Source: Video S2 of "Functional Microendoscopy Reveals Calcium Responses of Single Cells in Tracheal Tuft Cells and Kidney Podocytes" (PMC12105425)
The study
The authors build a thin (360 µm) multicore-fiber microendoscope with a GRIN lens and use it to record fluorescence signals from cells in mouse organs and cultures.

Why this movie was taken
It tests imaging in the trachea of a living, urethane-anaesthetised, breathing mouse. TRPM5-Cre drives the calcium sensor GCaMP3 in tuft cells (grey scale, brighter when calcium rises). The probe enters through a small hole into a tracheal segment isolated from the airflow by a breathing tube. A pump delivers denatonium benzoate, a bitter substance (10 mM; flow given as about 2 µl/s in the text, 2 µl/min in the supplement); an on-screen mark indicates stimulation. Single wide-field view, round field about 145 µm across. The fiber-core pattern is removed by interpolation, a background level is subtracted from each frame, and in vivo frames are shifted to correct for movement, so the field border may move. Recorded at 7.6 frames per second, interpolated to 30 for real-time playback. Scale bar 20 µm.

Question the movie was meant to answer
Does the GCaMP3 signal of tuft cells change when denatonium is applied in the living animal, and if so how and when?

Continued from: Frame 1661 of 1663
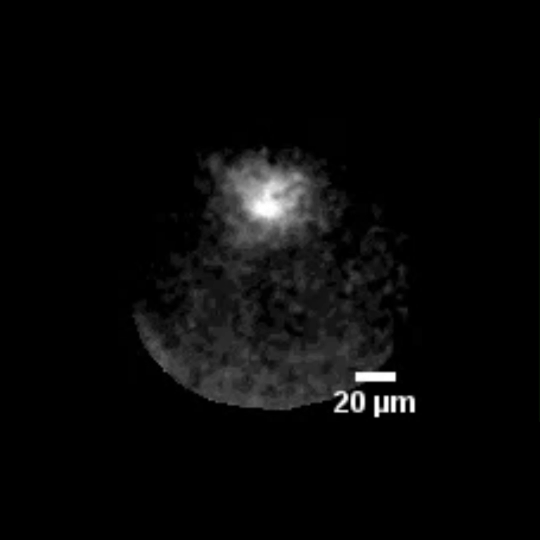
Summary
Tracheal tuft cells are sparse chemosensors. From other work, bitter molecules bind their Tas2r receptors, PLCβ2 makes IP3, stored calcium is released, and TRPM5 then opens, promoting acetylcholine release [PMC9367940]. Here GCaMP3 reports only the calcium step, in one group of probably one to a few cells.

At rest, until about 13.4 s, the bright core is 14 to 16 µm across. The group drifts about 4 µm along the wall and jumps briefly at about 1.2, 2.6, 3.8 and 12.8 s, probably as the wall moves. The stimulation mark is on from about 13.4 to 21.4 s. GCaMP3 starts rising with the mark, nears its plateau in about 1.5 s and holds a core of about 20 µm until a brief displacement at 19.5 s. The core then eases, to about 18 µm at 20 s, 17 µm at 24 to 28 s and near its resting size by 30 to 33 s. A slight regain to 16 µm near 34 to 36 s fades to about 15 µm by 49 s. A drop at 52.3 s reverses within about 0.3 s, probably reflecting lost focus, and the last exposure of the movie dims again. A faint spot about 35 µm away brightens and fades alongside the group.

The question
Mostly answered for time course. The tuft cells' GCaMP3 signal rises within about half a second of the mark, stays raised for about 6 s, and returns close to rest about 10 s after the mark ends. Frame 405 shows no response yet; frames 525 and 641 show the rise and plateau; frames 837 to about 990 show the decline.

A calcium response is probable, but bitter detection is not proven. Against it, a jolt precedes the rise, the core drifts during it, and the outer halo shrinks and stays shrunken, so part of the rise may be sharper focus. In its favour, the core later falls with little change in position or halo. The dark notch stays fixed to the probe's border while the core moves, so it is no landmark for the cells. The authors' in situ recording, with a droplet and without flow, shows a similar course: a rise beginning within about a second of the mark, a peak 4 to 8 s after it appears, and near-baseline signal about 10 s after it ends. In other work 83 of 86 tracheal tuft cells responded to 10 mM denatonium [PMC10396310]. Vehicle and repeat applications are missing, and saturation hides the amplitude.

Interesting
1. The calcium signal outlasts the mark by about 8 to 10 s, far longer than GCaMP3 needs to dim. Denatonium could linger in the isolated segment, or calcium entry could continue. Confidence is moderate. Any elevation after about 30 s is too small to claim. A tracer dye with active washout, unsaturated recording and TRPM5 or PLCβ2 knockouts would separate these.

2. The group loses and regains its signal between about 52.2 and 52.5 s, too fast and too complete for ordinary calcium clearance, and similar though weaker jumps occur before stimulation and at 19.5 s. They probably reflect wall movement, but the jumps before stimulation show that a bitter-triggered reflex is not needed. Their cause is uncertain. Simultaneous breathing records and a calcium-insensitive fluorophore would test it.

3. A faint spot about 35 µm from the core rises at stimulation and fades afterwards with the group, while the halo between them does not brighten. It could be a second tuft cell detecting denatonium independently, or the same movement changing the light collected there. Confidence is low. No spread is visible, but neighbouring cell types lack the sensor; expressing one throughout the epithelium, with and without acetylcholine receptor block, would reveal local signalling.

